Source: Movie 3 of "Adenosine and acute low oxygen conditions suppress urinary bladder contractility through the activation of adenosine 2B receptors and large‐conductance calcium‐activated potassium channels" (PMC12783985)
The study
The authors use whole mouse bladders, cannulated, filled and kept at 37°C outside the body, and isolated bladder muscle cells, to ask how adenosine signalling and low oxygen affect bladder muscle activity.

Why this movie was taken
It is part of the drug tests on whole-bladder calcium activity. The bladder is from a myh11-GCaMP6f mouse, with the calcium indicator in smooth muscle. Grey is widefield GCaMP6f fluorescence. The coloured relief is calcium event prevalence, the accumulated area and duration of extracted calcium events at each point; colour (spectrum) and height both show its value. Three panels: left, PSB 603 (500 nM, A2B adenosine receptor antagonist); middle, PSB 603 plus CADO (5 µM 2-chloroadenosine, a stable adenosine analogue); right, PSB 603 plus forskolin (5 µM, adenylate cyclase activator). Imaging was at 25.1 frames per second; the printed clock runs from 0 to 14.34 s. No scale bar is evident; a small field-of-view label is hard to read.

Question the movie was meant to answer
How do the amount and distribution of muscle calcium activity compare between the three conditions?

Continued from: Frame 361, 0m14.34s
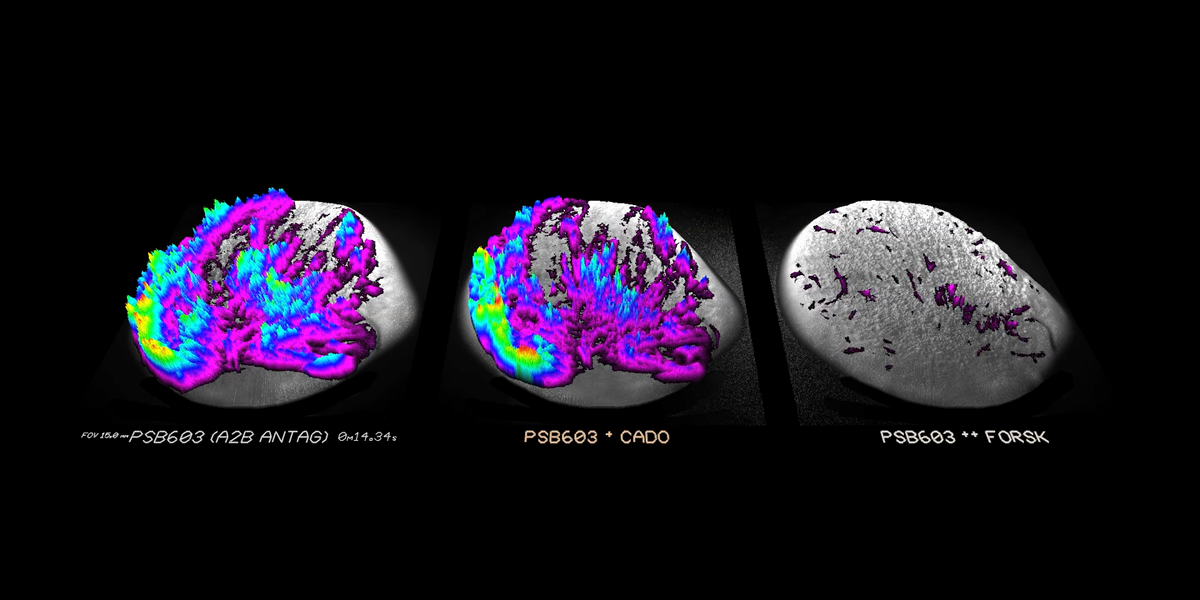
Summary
Detrusor bundles are excitable and coupled. In detrusor generally, action potentials admit calcium through L-type channels and pass between cells through gap junctions [PMC13134435], turning local events into regional contractions. A2B receptors typically raise cAMP through Gs, which quiets the muscle; in rat bladder, A2B inhibition of spontaneous activity needs BK potassium channels [PMC5353659].

With PSB 603 alone, patches active by 0.32 s had joined by 1.79 s into territories marking about 40% of the wall. Later activity mostly added prevalence to bundles already used. The margin opposite the neck burst repeatedly, with its middle gaining fastest at about 1.6, 4.9, 7.9, 10.8 and 14.1 s and different bundles gaining most each time. The CADO-treated wall behaved similarly. After a brief start near 0.2 s, its mid-margin gained fastest at about 2.8, 6.2, 8.7, 11.6 and 13.9 s, and its peaks by 13.67 s matched those under PSB 603 alone.

Under forskolin, small events continued for all 14.34 s without a regional burst. The cAMP pathway probably limits recruitment of coupled bundles more than it abolishes local calcium events. Because the map accumulates, persistent patches record past activity, not sustained calcium.

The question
The movie answers this for one short record per condition. By the end, events marked about three quarters of the wall under PSB 603 with or without CADO, against about 8% under forskolin. Activity was concentrated opposite the neck and in the central fan in the first two conditions (3.59, 8.29, 11.87 and 14.34 s). The CADO wall kept more silent gaps in its upper part and summed roughly a quarter less prevalence, but its marginal peaks and burst intervals were comparable. Forskolin left sparse, low-prevalence events, a clear contrast in every frame after the start.

This fits CADO acting mainly through A2B and forskolin bypassing the block. CADO without PSB 603 is not in this movie, but the study's companion recording shows it: events marked about 80% of the wall at baseline and about 7% with CADO. The panels here probably show one bladder, since outline and vessel match. Run-down could contribute if forskolin came last, and the smaller CADO total could be a modest residual effect or burst timing.

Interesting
First, the margin opposite the neck fired at roughly 2.4 to 3.4 s intervals with and without CADO. This may be a recovery-limited rhythm. I am moderately sure of the recurrence, but unsure of the mechanism with so few cycles. Longer recordings with potassium channel or store-uptake blockers, analysed as event times, would test it.

Second, that margin repeatedly gained most, although the leading bundles varied: central muscle led some bursts, the upper or lower margin others. It could hold more excitable or better-coupled muscle, with no fixed pacemaker. I am fairly confident of the pattern in this bladder, but wall curvature, focus or local stretch could bias it. Rotating the bladder, varying filling and mapping gap junctions and ion channels would help.

Third, forskolin's largest group of residual events lay between mid-wall and the vessel and gained prevalence at the same sites. Most residual events fell in muscle that also fired in the other conditions, but that territory covers most of the wall, so the overlap alone means little. They could be local store release or spikes that fail to spread. I am confident of the events, but not their source. High-magnification calcium imaging with membrane-potential recording, then nifedipine or ryanodine, could distinguish these.

